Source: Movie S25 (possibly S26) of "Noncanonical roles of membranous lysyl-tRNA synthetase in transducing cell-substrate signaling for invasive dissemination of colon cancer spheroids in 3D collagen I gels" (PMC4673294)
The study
The authors embed small clusters (spheroids) of human HCT116 colon cancer cells, with normal, raised or shRNA-suppressed KRS, in collagen I gel (2 mg/ml in the captions available) and film them. They test what KRS, and the signalling proteins ERK1/2, paxillin and FAK, do in cell behaviour at the spheroid edge.

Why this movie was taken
It probably belongs to the set (S25 to S30) on HCT116 cells, including KRS-suppressed clones, with stable transfection of ERK, paxillin or both. This file has no caption; the exact clone and transfection are not known, and it could be a control. One spheroid is shown in a single greyscale panel, apparently transmitted light, with no fluorescent marker. Imaging began about 3 h after embedding. The printed clock runs from 00:00 to 001:04:00 (1 day 4 h, so 28 h); the frame interval is uncertain. Scale bar 40 µm.

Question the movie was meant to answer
Do cells at the spheroid edge stay in place or move into the surrounding gel over this period, and does the spheroid change shape?

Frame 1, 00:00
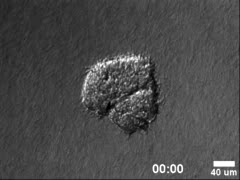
The colon cancer cells here form a compact cluster about 150 µm across, held together by cell-cell adhesion and surrounded by a collagen I network. HCT116 cells are epithelial and normally bind their neighbours through E-cadherin junctions, while edge cells also grip collagen through integrins. In other work, integrin engagement recruits FAK and paxillin and feeds ERK signalling, which speeds adhesion turnover and protrusion; the paper places KRS upstream of this route. The experiment asks which attachment wins at the edge: cells that stay cohesive, or cells that loosen and enter the gel. Because the clone is unknown, either outcome is possible.

About 3 h after embedding, the spheroid is still cohesive, with no separate cells in the surrounding gel. It consists of two lobes meeting at a deep cleft, probably two clusters that have not fully merged or one that folded during embedding. The border already carries short, fine spikes around much of its perimeter, and the smaller lobe has a few pointed extensions at its free end. These are probably filopodia-like protrusions probing the collagen, although fibres bunched against the surface could look similar in transmitted light. Edge cells therefore seem to have begun contacting the matrix, but no cell body has moved out.

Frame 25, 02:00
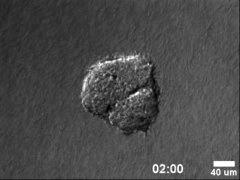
The cluster is pulling itself together rather than releasing cells: over these two hours the edge cells stay in place and begin to bridge the mouth of the notch. A faint sheet spans the gap between the lobes' flanks by 01:00-02:00, probably lamellae reaching across from one lobe to the other, and a low bump swells from 00:30 on the flank at the opposite end of the cleft. The smaller lobe has rounded, its tapered free end becoming broader and blunter, as expected if cortical actomyosin tension smooths the free surface, as in other epithelial aggregates. The cleft is harder to follow through its middle at 02:00, though a dark notch remains at one end and a sharp boundary at the other. The gel texture changes at that same time point, so focus may soften the groove, and fusion is only possible.

The edge cells still probe the collagen: fine spikes persist along the larger lobe, but are sparser along the flank of the smaller one, where one of the pointed extensions has shortened and another remains. These protrusions have not led to any cell body entering the gel, so cohesion is winning so far.

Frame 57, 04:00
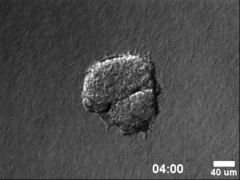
The edge cells are stepping up their grip on the collagen, mainly where the two lobes meet. The sheet across the outer mouth of the notch, faint until now, becomes distinct from 02:30, and by 04:00 it joins the lobes' flanks and is drawn to a point in the gel. At the opposite end of the cleft the low bump grows into a wedge-shaped protrusion. These are probably actin-driven lamellae anchored by integrins, with tension between anchor points giving the concave edges. Fine spikes persist along the larger lobe.

Inside, the cleft is again a nearly continuous, sharp line, so the lobes are pressed together and bridged at the rim, but still distinct. The larger lobe's surface has lost its small pit and looks smoother, perhaps through compaction, though focus could contribute. At its corner near the notch, a rounded, cell-sized outline emerges from about 03:00 and is clear by 04:00; it could be a cell rounding for division, a large bleb or a loosening cell. It remains attached, and no cell has entered the gel.

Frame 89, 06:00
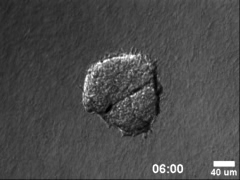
The two lobes are adjusting to each other under tension while the edge cells stay in place. Near the wedge-shaped protrusion the cleft had forked since the first hour, with a fainter groove running off toward the larger lobe. Between 04:30 and 06:00 the cleft straightens into that groove and its old, bent end fades, so its meeting point with the flank moves roughly 20 µm toward the larger lobe. The small group of cells in the fork now sits with the smaller lobe, probably because tension has rebalanced across the contact, although slow focus drift could contribute. The boundary remains sharp and the dark notch persists, so the lobes are pressed together but not visibly fused.

Across the notch, the sheet keeps its point in the gel until about 05:30. By 06:00 the point has shortened and the concave edge is straighter, which suggests that this anchor is releasing or the sheet is filling out behind it. The rounded outline at the larger lobe's corner is faint at 05:00-05:30 but visible again at 06:00, still attached and without daughters, so the body seems to persist and its fading was probably optical. Fine spikes and the wedge persist, so the edge still probes collagen without invading it.

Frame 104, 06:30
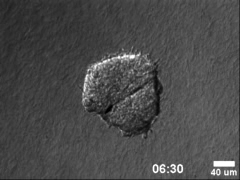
The edge cells keep their places over this half hour, and the two lobes remain pressed together but distinct: the cleft is still straight, with its dark notch and the sheet bridging its mouth. Near the cleft's opposite end, a fainter line now runs alongside it within the larger lobe, possibly because the contact face slopes or the cells there are stretched along it. The wedge-shaped protrusion beside it looks smoother and rounder, perhaps because its lamella is filling with cytoplasm, but no cell body has left. Fine spikes persist, and the larger lobe's corner nearest this end shows coarser ones, so probing continues.

The cells are seen only once every half hour, so this is a single step between two views; the gel texture changes slightly more than usual, and a small focus drift makes the finer differences tentative. The rounded body at the larger lobe's corner by the notch is sharper than at 06:00 and still attached, which supports a persistent rounded cell.

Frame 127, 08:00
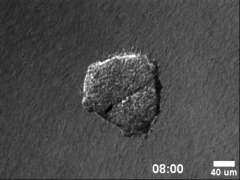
The edge cells are pulling the border between the two lobes taut rather than letting go of one another. The sheet bridging the notch had an uneven, spiky margin at 06:30; by 07:30 it runs nearly straight from the larger lobe's corner to the smaller lobe's free end. A contractile actomyosin bundle shared by the edge cells probably tightens it between adhesions, though actin is not labelled here.

The rounded body at that corner now bulges clearly past the outline, roughly 20 µm across. It stays attached and shows no daughters, so a rounded or loosely held cell seems likelier than a brief bleb. The wedge is pointed again, so its earlier rounding was transient or optical and does not support filling with cytoplasm.

The lobes remain distinct around the notch, but the cleft is fainter toward the wedge. A small bright body mid-cleft becomes a short ridge, possibly a bleb, debris or a surface fold. Fine spikes persist; no cell has entered the gel.

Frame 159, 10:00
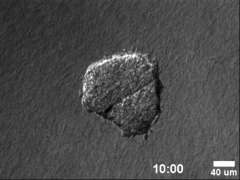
The cluster stays cohesive and smooths part of its surface, with no cell entering the gel. The rounded body at the larger lobe's corner by the notch sinks back toward the outline: it still bulges at 08:00, is less distinct by about 09:30, and forms a broad, continuous corner by 10:00. The gel stays equally sharp through this, so the change is probably real: neighbours may have drawn this cell back through their adhesions, or it has flattened against them. The larger lobe's opposite shoulder along the same side also rounds, as expected if cortical tension evens out the free surface.

The lobes have not fused further: the cleft is sharp again toward the wedge, so its fainter look at 08:00 was brief, and the notch remains open. The bridging sheet is thicker and more uneven at the notch mouth, so its taut, straight margin was temporary; local lamellar spreading or relaxed tension could explain this. The mid-cleft ridge breaks into grains. Probing continues without invasion: the wedge and fine spikes persist, short ridges begin to roughen the smaller lobe's free end from about 09:00, and a small oblique strip stands off the larger lobe's flank beside the rounded body by 10:00.

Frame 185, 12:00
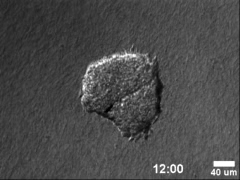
The edge cells are probing the collagen more strongly at the cluster's corners, still without leaving it. At the smaller lobe's free end, the short ridges become a fringe of separate, finger-like protrusions, clear by 10:30-11:00 and reaching roughly 10 µm into the gel by 12:00. A coarser point also rises from the larger lobe's corner nearest the wedge, and the thin strip on its flank by the rounded body sharpens into an oblique spike. Edge cells are probably polymerising actin where they can grip fibres, with traction concentrated at corners; KRS, ERK and paxillin activity cannot be read here.

The rounded body is again set off by an indentation from about 11:00, so its flattening at 10:00 was temporary. It remains attached.

The lobes stay distinct around the open notch. The cleft becomes wavier and fainter toward the wedge only at the end; the gel stays sharp, so the cells along the contact may be rearranging, but one view is not convincing fusion. The mid-cleft grains give way to one bright body that stays put, probably debris or a small bleb.

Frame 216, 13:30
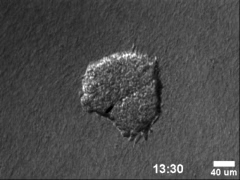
The edge cells at the smaller lobe's free end are extending the fingers they raised earlier, so probing deepens locally while the cluster holds together. The fringe resolves into fewer, more distinct protrusions, and by 13:30 one ends in a thin tip reaching roughly 10 µm further into the gel than at 12:00. Actin assembly behind stable integrin contacts with collagen would probably produce this slow growth, with weaker fingers retracting or merging. No cell body follows, so this is not yet invasion.

Elsewhere the edge is quieter: a long spike persists on the larger lobe's outer margin, while the wedge is blunter, as it has been transiently before. The rounded body stays attached and indented.

The lobes remain distinct around the open notch. The cleft sharpens around 12:30-13:00, then softens again toward the wedge while the gel stays equally sharp, so the cells along the contact are probably shifting back and forth rather than fusing for good. In the larger lobe, an oblique groove is becoming clearer near the corner by the wedge. The bright mid-cleft body gives way to a row of small grains, so a surface fold or bleb fits better than fixed debris.

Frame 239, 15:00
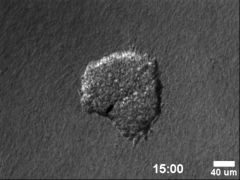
The edge cells are maintaining their foothold in the collagen rather than advancing. At the smaller lobe's free end, the longest finger keeps its reach but its thin tip becomes thicker, while a neighbouring finger turns shorter and blunter. Some protrusions have probably stabilised on integrin contacts as others lose grip and retract. On the larger lobe's outer margin, the long spike fades to a stub from about 14:00, so that contact probably did not last. No cell body has followed any finger into the gel.

The lobes remain distinct around the open notch. The oblique groove in the larger lobe near its corner by the wedge deepens around 14:30, and at the same time the cleft softens toward the wedge. The gel texture hardly changes, so this is probably a real rearrangement: cells near this corner may be drawing apart along a border or buckling into a surface fold, although nothing here labels their junctions. The rounded body is less sharply indented by 15:00 but still attached; given its earlier comings and goings, this is not good evidence of reintegration.

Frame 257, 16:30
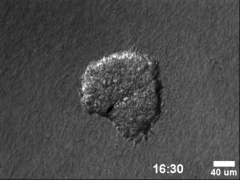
The edge cells are holding the same footholds in the collagen over these ninety minutes, neither advancing nor withdrawing as a group. At the smaller lobe's free end, the fingers stay rooted in the same places. The longest keeps nearly the same reach while its tip varies in thickness, as expected if integrin contacts anchor its base while actin at the tip turns over. This persistence supports stabilised protrusions, yet no cell body has followed one into the gel. On the larger lobe's flank, a thin strip again stands beside the rounded body at 15:30-16:00, at the site used around 10:00-12:00.

At the larger lobe's corner near the wedge, a thin spike stands out at 16:00 but is gone by 16:30 while the gel stays sharp, so this was a brief probe. The wedge itself is low and blunt. The oblique groove beside this corner persists through a focus shift at 15:30 and is still traceable at 16:30, though softer, so it is a feature of the cells lasting about three hours. Small bright grains also begin to mark a spot inside the larger lobe at 16:30.

The notch remains open, the lobes remain distinct, and the indented rounded body is still attached.

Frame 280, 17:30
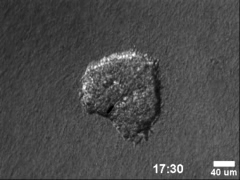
The edge cells keep their footholds in the collagen, and no cell body enters the gel. At the smaller lobe's free end the longest finger holds its reach, while the shorter fingers on the notch side merge into a blunter margin by 17:30. Weak protrusions have probably retracted or been joined by a spreading lamella, while better-anchored ones persist. The wedge is nearly flat, and short spikes remain at the larger lobe's corner beside it. On the larger lobe's flank, a small knob stands off the surface beside the rounded body by 17:30, where thin strips stood before, so cells there seem to be thickening a contact at a site they have used repeatedly.

Inside the larger lobe, the spot marked by grains at 16:30 becomes a small pit flanked by two bright grains by 17:00 and is still there at 17:30. It forms while the gel texture is steady and survives a focus shift at 17:30, so it is probably a real depression. Cells there may be constricting or rearranging at the surface, or one may be rounding, blebbing or dying; without a nuclear or death marker, I cannot separate these.

The notch remains open as a dark slit and the lobes stay distinct. The rounded body is still attached, though its indentation is softer.

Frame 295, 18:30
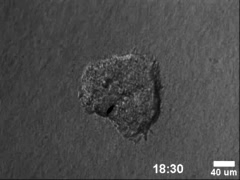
The edge cells keep their footholds and the cluster stays cohesive: fine spikes remain along the larger lobe, and no cell body has entered the gel. At the smaller lobe's free end the fingers stay rooted in the same places, though the longest looks slightly shorter by 18:30. Its tip may have retracted from a weak contact.

Between 18:00 and 18:30 the contrast and grain change in one step across both the cells and the gel, so optics, not the cells, probably explains the dimmer rim, the smoother patch beside the notch and perhaps that shortening.

The pit inside the larger lobe keeps its position through this step and now appears as a darker hollow beside one bright bead. That makes a real structure likelier than a focus artefact. Surface constriction, a rounded cell or a dying one all remain possible, but its persistence since 17:00 argues against a brief bleb.

The notch stays open, the lobes remain distinct near it, and the rounded body is still attached.

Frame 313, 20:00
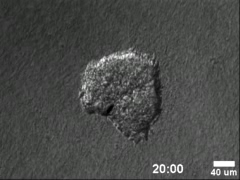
The edge cells keep their positions for another ninety minutes, with no cell body entering the gel, but the larger lobe's corner beside the notch changes form. Where a thin sheet ran from that corner across the notch mouth, two rounded bulges roughly 20 µm across stand side by side by 20:00, separated by an indentation. The sheet has probably retracted or thickened as edge cells rounded up there. At the smaller lobe's free end the fingers keep their reach, and the longest again projects about as far as before, so its apparent shortening at 18:30 was probably optical. The spaces between their bases look more filled by 20:00, perhaps because a lamella is spreading between anchored protrusions. Fine spikes along the larger lobe and the knob on its flank persist.

Contrast returns in one step by 19:00, but the pit inside the larger lobe keeps its place as an oblique hollow beside the same bright bead, becoming shallower by 20:00. Being visible under two optical conditions, it is a real depression, though its cause is still unknown.

The cleft is a continuous line at 19:00, so the lobes remain distinct. A rounded contour roughly 30 µm across appears beside it in the smaller lobe at 19:30 and softens by 20:00 while the gel stays sharp, so a passing bulge of one or more cells is likely. The notch stays open.

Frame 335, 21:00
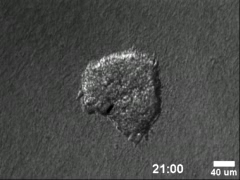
The edge cells renew their probing of the collagen at scattered points while the cluster stays cohesive. On the larger lobe's flank, the knob that has stood beside the rounded corner since 17:30 lengthens into a distinct oblique spike by 20:30. It is still there at 21:00, reaching about 5 µm further into the gel. Cells therefore extend from a foothold they have kept, close to where thin strips stood around 10:00-12:00. Actin assembly behind new integrin contacts would probably drive it, though a fibre being pulled in could look similar.

At the smaller lobe's free end, the fingers separate into thicker, roughly parallel ridges by 20:30 without clearly gaining reach. By 21:00 two of them converge on one tip with a thin web between them, probably a lamella spanning two anchored edges. The dark finger on the side away from the notch becomes thinner and less distinct, perhaps retracting.

The cleft fades into grains toward the wedge although the gel stays sharp; cells along the contact may be rearranging, but this is not convincing fusion. The hollow in the larger lobe is still traceable. The notch stays open, the two rounded bulges beside it remain attached, and no cell body has followed a protrusion into the gel.

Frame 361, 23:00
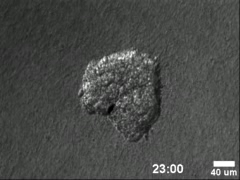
The edge cells are losing some of their reach into the collagen, and no cell body has entered the gel. At the smaller lobe's free end, the fingers and the web between them keep their length until 22:00, then shorten and merge into a smooth, rounded margin by 23:00. The tip has drawn back roughly 10 µm; only a small finger on the side away from the notch clearly remains. Anchors have probably released and let cortical tension round this end. Contrast shifts at 21:30 and 22:30 make the exact timing less certain.

The spike on the larger lobe's flank shortens by 21:30, but its knob stays through 23:00, so this foothold is kept even as its thin extension retracts. Meanwhile a thin spike rises from the larger lobe's corner near the wedge at 22:30, reaching roughly 20 µm into the gel, and is shorter at 23:00, so probing continues elsewhere.

The cleft can again be followed toward the wedge and the notch stays open between the smaller lobe and the paired bulges, so the lobes are still distinct. The hollow in the larger lobe remains through the contrast shifts until about 22:30 and is fading at 23:00. Having lasted about six hours, it is a slow surface depression rather than a brief bleb.

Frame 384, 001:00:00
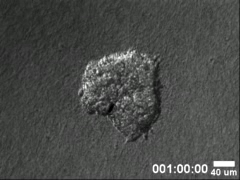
The edge cells re-establish a grip on the collagen at the smaller lobe's free end, so the rounding at 23:00 was only a brief pause in probing. By 23:30 the rounded margin has drawn out into a pointed spike on its notch side, projecting roughly 5-10 µm. The spike is still there at 24:00, and the edge between it and the remaining finger now runs straighter. New actin-driven protrusion anchored by integrins, with tension between two footholds, would probably produce this shape. No cell body follows the spike into the gel.

The larger lobe also keeps probing: fine spikes along its outer margin stand out from 23:30, its corner near the wedge looks more pointed by 24:00, and the knob on its flank persists. Its surface also looks coarser, with rounded grains and grooves beside the notch, as if more surface cells are bulging individually.

A rounded contour roughly 30 µm across reappears beside the cleft in the smaller lobe at 24:00, much as at 19:30. The gel texture is steady over this hour, so a real bulge of one or more cells is likelier than focus. The cleft fades beside it, and the notch stays open.

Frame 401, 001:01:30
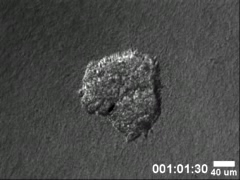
The edge cells are still testing the collagen with short-lived protrusions, and a compact body begins to take shape at the smaller lobe's free end. Between the spike and the finger there, the straight margin of 24:00 gives way by 25:00-25:30 to an outlined oval roughly 30 µm long and 12 µm wide. It could be a single edge cell bulging into the gel or a thick fold of lamella; it stays attached, with the spike at one end. The margin on its notch side becomes more uneven. No separate cell body enters the gel.

At the larger lobe's corner near the wedge, a thin spike lengthens by 24:30 and reaches roughly 20 µm into the gel at 25:00, about as far as the probe there at 22:30. By 25:30 only a short stub remains although the gel is equally sharp. Actin bundles probably pushed it out, and it retracted when its integrin contacts failed to mature, although an aligned collagen fibre may have lengthened its outline. The knob on the lobe's flank also carries finer spikes by 25:00.

The rounded contour beside the cleft breaks up from 24:30, partly during a contrast shift, and the cleft is sharp again by 25:30, so the bulge was temporary. The notch stays open and the lobes are distinct.

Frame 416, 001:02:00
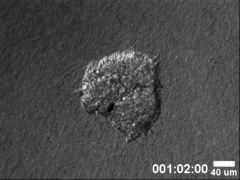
The edge cells shift their probing to new sites on the collagen within this half hour, while the cluster stays cohesive. On the larger lobe's flank, the knob sends out a thin spike reaching about 10 µm further into the gel, at a site used before, which supports the idea of a reusable foothold there. The corner near the wedge also regains an oblique spike from its stub. Actin bundles probably drive both, though whether their integrin contacts mature cannot be seen.

At the smaller lobe's free end, the oval body keeps its outline and stays attached, with the spike at its end. The margin toward the notch changes from uneven to nearly straight, running to that spike, while the finger on the far side looks shorter. Actomyosin tension has probably returned along this edge, anchored at the spike.

The cleft is sharp near the wedge but broken into grains midway, and the grooves around the rounded bulges soften. The gel texture barely changes while the cell surface changes more than usual, so cells are probably rearranging there rather than drifting out of focus. The notch stays open, and no cell body enters the gel.

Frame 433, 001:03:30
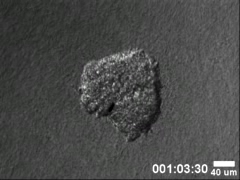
The edge cells pull back some of their newest probes while the cluster stays cohesive. On the larger lobe's flank, the thin spike persists through 26:30, then shortens to a stub by 27:00. The site is probably reusable, but this contact did not last. The oblique spike near the wedge also shortens into a blunt corner by 27:30, and no cell body has followed either probe into the gel.

At the smaller lobe's free end, the oval body becomes more sharply outlined and a groove forms at its base by 27:30, so one cell or a thick fold is standing out from its neighbours while remaining attached. The margin toward the notch turns uneven as its spike keeps its place, so the taut edge at 26:00 was again temporary. Beside the notch, the larger lobe's two rounded bulges stay prominent, with a short nub in the groove between them at 27:30; edge cells there are probably rounding or loosening without leaving.

The larger lobe's outer margin looks straighter and more angular at 27:30, perhaps tensed between footholds, but the contrast of the gel shifts at the same moment, so focus may contribute. The cleft near the wedge becomes a short hollow, then fades; with the notch still open, this is not convincing fusion.

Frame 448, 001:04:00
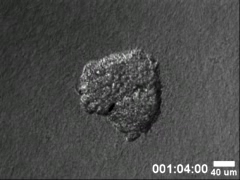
The edge cells end the movie as they began: probing the collagen, but still held within the cluster. At the smaller lobe's free end, the oval body outlined since 25:00 stands out as a knob about 30 µm long and 12 µm wide, now set off by a dark groove at its base but still attached; an edge cell may be loosening from its neighbours here, though a folded lamella could look similar. On the larger lobe's flank, the stub beside the rounded bulges is replaced by a thin, curved outline bulging about 5 µm outward, perhaps a small lamella or bleb. The nub between those bulges is gone, and the finger on the far side of the knob looks shorter, so weak integrin contacts have probably released. The gel texture hardly changes in this half hour, so these are likely real. The cleft near the wedge sharpens again, so its fading at 27:30 was not fusion.

Over 28 h, the edge cells have extended and withdrawn protrusions without any cell body visibly separating into the gel. The spheroid remains two-lobed and about 150 µm across, with only local changes in shape. Cohesion has therefore outweighed matrix traction here, but with the clone unknown, this cannot be attributed to KRS, ERK or paxillin.

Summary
Two opposing attachments shape this HCT116 spheroid: cell-cell adhesion holds it together, while edge cells grip the surrounding collagen, probably through integrins and actin-driven protrusions. In other work, HCT116 cells that lack P-cadherin fail to form spheroids (PMC5773514). Cohesion prevailed throughout the 28 h. The spheroid began as two lobes separated by a deep cleft, with fine spikes around the edge. A thin sheet bridged the notch faintly by 01:00–02:00 and clearly from 02:30, was nearly straight at 07:30–08:00, probably under actomyosin tension, and was uneven again by 10:00. By 20:00 two rounded, roughly cell-sized bulges had replaced it at the larger lobe's corner. Edge cells at the smaller lobe's free end raised separate fingers by 11:00, extended them by 13:30 and kept them until about 22:00. These shortened by 23:00, and a new spike followed at 23:30. From 25:00 an oval body about 30 by 12 µm took shape at this tip; at 28:00 it was grooved at its base but still attached. A hollow in the larger lobe lasted from about 17:00 to 22:30. The cleft is less continuous late on, so partial fusion deeper in is possible.

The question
The edge cells stayed in place: they repeatedly probed the gel, but no separate cell body entered it. The movie answers this clearly within its focal plane; escape above or below it cannot be excluded. The cells are seen only once every 30 min, so faster probing is missed. The attached oval body is the closest approach to escape, and what it does next is unknown. In another movie of the study, probably parental HCT116 cells judging by its file number, separate cells lie in the gel by 16 h, so this kind of imaging can show escape.

Shape change is modest. The outline became more angular by 08:00 and tapered at the smaller lobe by 16:30, lengthening by about 6%. The larger lobe's surface smoothed over the first 14 h, then coarsened again as rounded bulges appeared. Internal fusion remains uncertain. The movie alone cannot say what KRS, ERK or paxillin contributes, because the clone is unknown and no matched control is identified.

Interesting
1. The spheroid barely grows: its outline area rises by about 9%, with most of that rise in the first 16 h. Parental HCT116 cells in culture doubled in 28.5 h in one study (PMC2361533), which would enlarge a cross-section by roughly 60% if the cluster grew evenly. Slow division, cell loss or compaction could be offsetting growth. I am fairly sure of the size in this plane, but not of the cause. Volume imaging with nuclear, EdU and cleaved-caspase labels would separate these.

2. The notch stays open for 28 h, although a sheet bridges its mouth for many hours and is briefly taut. A shared contractile cable may span the gap without closing it, or collagen trapped there may keep the lobes apart. The open notch is clear; the cable is a guess. Live actin and myosin imaging, laser cutting of the margin and collagen reflection imaging would test both.

3. Protrusions recur near the same sites, especially on the larger lobe's flank: thin strips at 10:00–12:00 and 15:30, a knob from 17:30 to about 25:30, and spikes from it at 20:30 and 26:00. Another site, the corner near the wedge, sent out probes of about 20 µm at 22:30 and 25:00. Local fibres or persistent adhesions may make reusable footholds. My confidence is moderate for the flank site, because it recurs while the gel stays in focus, and low for the cause. Paxillin-GFP with fibre imaging every minute or so could test this.

